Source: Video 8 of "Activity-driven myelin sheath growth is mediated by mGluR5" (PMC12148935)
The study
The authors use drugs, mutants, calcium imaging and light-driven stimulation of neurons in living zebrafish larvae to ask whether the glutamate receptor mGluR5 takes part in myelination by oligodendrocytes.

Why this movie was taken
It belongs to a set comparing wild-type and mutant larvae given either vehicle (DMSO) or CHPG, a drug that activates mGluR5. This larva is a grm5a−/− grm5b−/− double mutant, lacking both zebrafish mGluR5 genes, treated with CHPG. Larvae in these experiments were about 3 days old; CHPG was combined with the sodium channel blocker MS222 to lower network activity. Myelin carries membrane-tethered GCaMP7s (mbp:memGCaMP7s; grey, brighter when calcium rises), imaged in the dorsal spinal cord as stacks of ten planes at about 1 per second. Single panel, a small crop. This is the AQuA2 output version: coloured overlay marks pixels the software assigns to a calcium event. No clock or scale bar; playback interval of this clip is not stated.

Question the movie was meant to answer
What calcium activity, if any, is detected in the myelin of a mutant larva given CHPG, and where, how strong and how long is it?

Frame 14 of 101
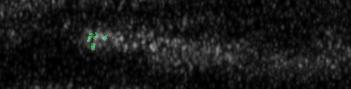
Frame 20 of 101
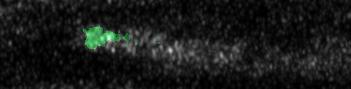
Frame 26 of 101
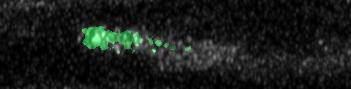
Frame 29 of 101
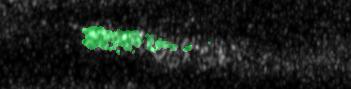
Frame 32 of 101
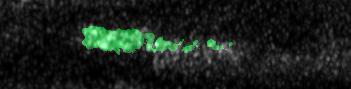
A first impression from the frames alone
The slow rise spreads from one end and begins to fall first at that same end. Seen: the signal reaches half of its rise near frame 12 at the origin and near frame 26 at the far end, with a smooth gradient between. The origin begins to fall by about frame 49 while the block stays near its peak. By frame 66 the origin is the lowest part. Inference: supply may start and stop at the origin with calcium spreading along the sheath, or channels or stores may open progressively along it. A diffusing signal should slow and shrink with distance, whereas a regenerative one should keep its speed and height. The far end reaches a similar height late, so the regenerative option is worth testing, though slow filling of a closed compartment could also do this.

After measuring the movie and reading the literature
Calcium rise creeps along one myelin sheath
In the one myelin sheath filmed here, from a zebrafish larva lacking the glutamate receptor mGluR5, calcium rose at one end first and reached the far part about 10 to 15 seconds later; it may also have begun to fall first where it began, but that is less certain.

Myelin sheaths in young zebrafish show slow calcium rises. Does the rise in this sheath, from a larva without mGluR5, move along it or come up everywhere at once? Three tests that would settle the cause could not be run: a calcium-insensitive channel, block of release or entry channels, and more events per genotype.

The overlay in the clip grows with the event, so I measured its raw twin, Supplementary Video 7, which matches frame for frame. The left end reached half its rise at frame 11 and the far bins at 20-24. None of 2000 simulations with one shared time course gave so steep an order. It also holds inside the upper block, where no second sheath overlaps (p=0.001). Neighbouring sheath and background stayed flat, and the whole field moved less than a pixel. The rise order is real in this one event. It is not a smooth gradient: most delay falls in the first third, followed by a plateau.

The fall is only suggestive. The origin drops to 75% at frame 50, against 58-64 elsewhere, and is lowest at frames 57-66. Simulated p values are 0.048 and, within the block, 0.019, but both bootstrap intervals for the slope include zero. An overlapping lower sheath has its own sudden event from frame 79, which spoils the late signal on the right.

How calcium spreads is untested. Travelling delay fits better than simultaneous rise, but constant speed and a slowing front tie. Simple diffusion from the end uses few parameters and gives a plausible constant, yet its raw misfit is no better than simultaneous rise and it misses the origin near the peak. The estimated speed is 0.4-0.5 µm/s.

Of four independent events, two show end-to-end rise: this one and the wild type given CHPG, where arrival is near-linear at about 60 pixels per frame. Mutant vehicle showed no reliable order and wild-type vehicle had no testable event. The wild-type CHPG event does not fall first at its origin, which counts against a general rule.

The paper shows this event as a montage and one averaged trace in Fig. 4; I found no statement on spread. The nearest paper I opened, PMC11151195, measures slow oligodendrocyte calcium 'waves' but, in the passages read, no front. Waves in internodes are in the title of a 2019 paper I could not open. This is best taken as one new, slow example of a known kind.

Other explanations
Simultaneous rise with unequal labelling or noise: null p<0.001, BIC worse by 58; about 3%.
Tilt, drift or focus: shifts small and neighbour and background flat, but one channel only, so not excluded; about 5%.
AQuA2 mask growth: excluded as cause, order present in the raw twin.
Indicator saturation making the origin look early: the same indicator reaches dF/F about 2 in Video 3, a different sheath; the origin is not the tallest bin; about 5%.
Overlapping sheaths or separate compartments with different timing: a step near x=155 and a late event confined to the lower sheath show overlap. This can explain the flat half-rise plateau over the strand and its slow decay, not the rise order inside the block; about 20% as a contributor.
Passive diffusion with local clearance, regenerative front, or progressive local opening of channels or stores: all untested and not separable at this noise.

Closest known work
Nearest opened paper on oligodendrocyte calcium events: PMC11151195 (opened by passage). Same: slow calcium events, which it calls waves (>1 s), in myelinating oligodendrocytes. Differs: mouse/rodent-type spinal organ culture preparation; frequency, duration and amplitude only in the passages found, no front or direction along a sheath. 
PMC7438061 (by passage): local transients in branches of cultured rat oligodendrocytes; not end-to-end. 
PMC10767123 (by passage): calcium and sheath extension in mouse; no direction or speed in the passages found. 
PMC12148935 is the source. 
Not opened: Battefeld et al. 2019, Cell Rep, known here only by its title listed in PMC10767123 ('...transients and waves during early myelin internode remodeling'); probably the closest kind. One guessed id (PMC6326162) was a different paper. Baraban 2018 and Krasnow 2018, known here as references; PMC5742537, the id tried, was unavailable. 
Left as new: a measured, slow end-to-end arrival order in one zebrafish sheath without mGluR5. Whether the unopened papers already report this is unknown.

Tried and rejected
Double-sigmoid fits per bin: decay times unusable (t2 errors 3-14.5 frames), and their half-rise order was not monotonic either (x148 at 29.8, then x166 at 20.1). Distance-squared arrival was worse than linear (chi2 20 against 9), and a saturating form slightly better (6.3), so no constant-speed claim for this sheath. Origin-first fall lowered from confirmed to suggestive because both bootstrap slope intervals include zero and Video 3 lacks it. Video 5 order dropped for noise. Strand decay dropped for overlap. mGluR5-speed link lowered: one sheath per side.

